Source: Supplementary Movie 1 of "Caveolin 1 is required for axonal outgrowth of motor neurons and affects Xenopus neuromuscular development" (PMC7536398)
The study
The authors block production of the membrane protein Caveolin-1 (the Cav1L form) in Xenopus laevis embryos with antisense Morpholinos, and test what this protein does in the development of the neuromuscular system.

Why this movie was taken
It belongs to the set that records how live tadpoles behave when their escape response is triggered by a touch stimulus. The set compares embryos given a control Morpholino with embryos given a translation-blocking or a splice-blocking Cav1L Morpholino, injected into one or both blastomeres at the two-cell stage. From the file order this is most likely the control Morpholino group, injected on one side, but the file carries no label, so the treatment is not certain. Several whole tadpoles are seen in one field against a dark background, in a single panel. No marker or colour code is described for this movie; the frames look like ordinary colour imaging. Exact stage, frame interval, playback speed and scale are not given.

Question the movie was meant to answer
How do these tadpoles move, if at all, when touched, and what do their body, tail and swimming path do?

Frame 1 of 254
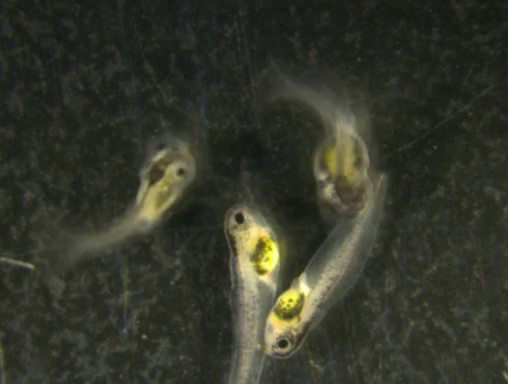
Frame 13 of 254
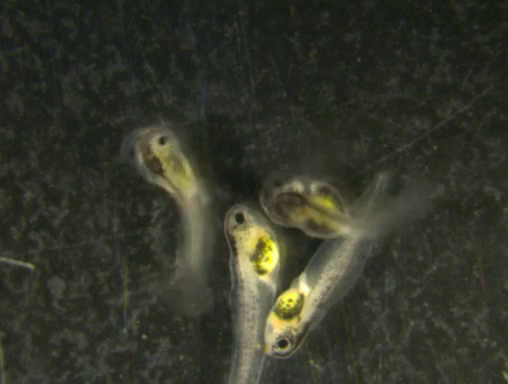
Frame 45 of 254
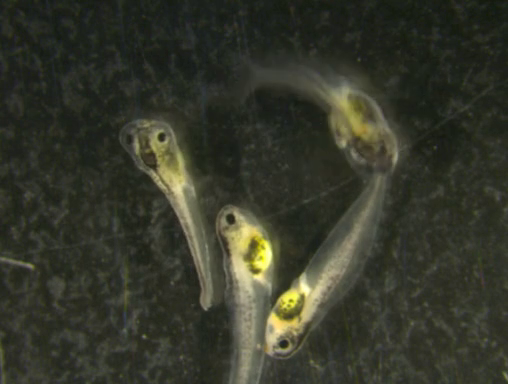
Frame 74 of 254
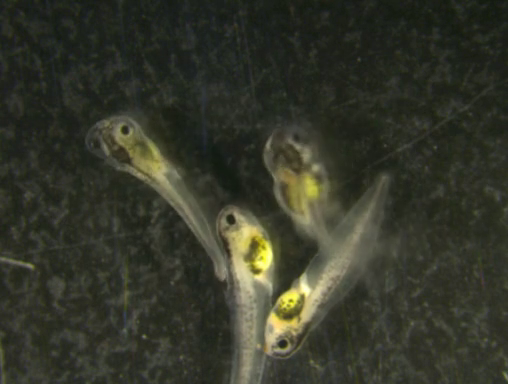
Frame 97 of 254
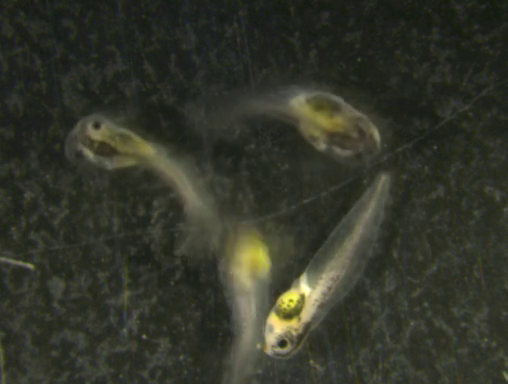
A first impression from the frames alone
Turn direction matches the side toward which the back tilts, and the roused tadpole swaps its upper flank before circling. At rest the central animal shows one flank, with its back to the left of its heading. Between 106 and 113 its gut and pigmented brain exchange sides, so it rolls past back-up. It then circles with the opposite flank up, its back toward the inside of every turn, and comes to rest at 251 on the side opposite to where it started. The lone animal tilts its back the other way, exposes the opposite flank and turns the opposite way, also toward its back. My notes treated roll as a nuisance; this coupling makes it a candidate cause. A stable roll error, or a bend with a dorsal component seen from above, could produce circling without one weak flank. Alternatively, one-sided contraction may cause both roll and yaw. Only two animals show the match clearly, and the swimmer often looks nearly back-up, so the rule is a guess.

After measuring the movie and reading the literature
Circling tadpoles roll, but roll does not steer
Tadpoles that swim in circles usually lean their back toward the inside of the turn, but three of the four measured kept turning the same way while almost upright, so leaning is not needed for the circling; what does cause it was not tested here.

What causes the circling was not tested here: the injected side is unseen, left and right tail beats were not measured, and there is no side view. What could be tested is whether back tilt steers these animals, and it came out against that idea.

Touched tadpoles should escape in a straight line. Here several swim round and round, and the first reader noticed that the back leans toward the centre of the circle. A balance fault could then replace the paper's explanation of one paralysed side.

The lean is real in sign. I scored back tilt from the dorsal midline and outline, and heading from snout and tail base (from). Among clearly tilted circling frames the back is inside in 27 of 27, from three animals. The roused tadpole also swaps its upper flank: back left at rest, back up at frame 110, back right by 113, and it ends on the opposite side. By eye, the other two circlers in file 3 also lean inside.

Tilt is nevertheless not needed for turning. Of 15 intervals with the back nearly up at both ends, 15 continue in the animal's usual direction; these come from three of four scored animals. The roused animal has only single upright frames. The swimmer turns equally fast upright and tilted (few intervals). In file 3 one tadpole makes a loop well over in about 20 frames and another mostly upright in about 19. The lone animal is most tilted when it hardly turns. The roused one starts its right turn, about 33 degrees, with its back outside, the reader's own refutation, though this is one start and could include recoil or a push.

Some measurements go the other way. Upright frames often keep a small inside tilt, within reading error. The roused animal drifts slightly left in one of 14 tilted intervals, and the lone animal briefly turns right. A consistent inside lean is not explained in detail by one-sided drive. File 3 animals on their flank keep a curve toward the back, so a dorsal bend may contribute; caveolin-1 loss disturbs axis extension.

The authors' account, paralysis of one side, remains the best fit at about 60%, by inference. I found no tilt in the passages read or in Figures 1 and 4; the other figures were not opened. Circling with rolling is known after ear lesions in Xenopus, and with side-lying in manganese-treated zebrafish. New is only this comparison in four animals.

Points were hand-placed and not blind, and a quarter of frames are duplicates.

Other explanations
1. Dorsal bend seen from above in a tadpole on its flank steers it: about 25% as main cause, and a plausible contributor in file 3. For: back-ward rest curve with fins in profile; caveolin-1 knockdown disturbs convergent extension and can bend axial mesoderm; it predicts the inside sign. Against: 15 of 15 near-upright intervals keep turning, when a dorsal bend would pitch rather than turn. A mixed lateral and dorsal bend is not excluded.

2. Stable roll error (balance fault) causes circling: about 5%. For: one-sided labyrinth removal gives rolling and circling in Xenopus. Against: turning at about zero roll, tilt at rest without turning, right turn begun with the back outside.

3. Oblique view or contact with the dish explains the tilt: about 5%. For: the swimmer's index changes with heading, 0 to +0.4 within each circle. Against: indices of 0.6-0.8 and the flank swap.

4. Chance or shared direction in the sign match: about 5%. Frames within an animal are not independent; six circlers in all (3 + 3), and the three in file 3 all turn left.

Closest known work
Nearest: PMC3741378 (opened). After one labyrinth is removed, Xenopus roll toward the lesion or circle horizontally in the same direction. Same: one-sided imbalance with circling and rolling. Differs: ear lesion, older animals, no Morpholino, rolling and circling scored as separate classes. Left as new: only the frame-by-frame comparison of back tilt with turning in these one-sided circlers (four animals).
PMC7536398 (source, opened): same movies, circling reported; roll not found.
PMC4213728 (opened): manganese-treated zebrafish larvae lie on their side, have a curved spine and swim in circles; circling is linked to long motor bursts and tail bends. Similar in form; other species and cause.
PMC8526847 (opened): review; postural syndrome after unilateral vestibular loss in tadpoles, dorsal tail lordosis in microgravity. No tilt-against-turn measurement in the passages read.
PMC6821757 (opened): Cav1 knockdown disturbs convergent extension in Xenopus; no swimming in the passages read.
PMC10006170 (abstract only): larval zebrafish right themselves from roll with a slight body bend.

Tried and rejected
Automatic yellow-gut tracking finds animals but links jump between neighbours (empty crops), so it was not used for roll; gut position is also asymmetric when the back is up. Hand-read midline and outline points replaced it. The index reads about 0.6-0.8 in clear flank-up frames and near 0 in clear back-up frames (lone f132-150, both eyes visible in several), but no second reader or blind repeat was done. Two file 3 circlers were judged by eye only. Corrections after checking: swimmer f103-112 is not an upright interval (it starts at +0.40); swimmer f125-190 rate dropped; the roused f116-123 reversal is now reported. Seven literature searches found no test of turn direction against back tilt in one-sided morphants, within open-access titles and abstracts only.

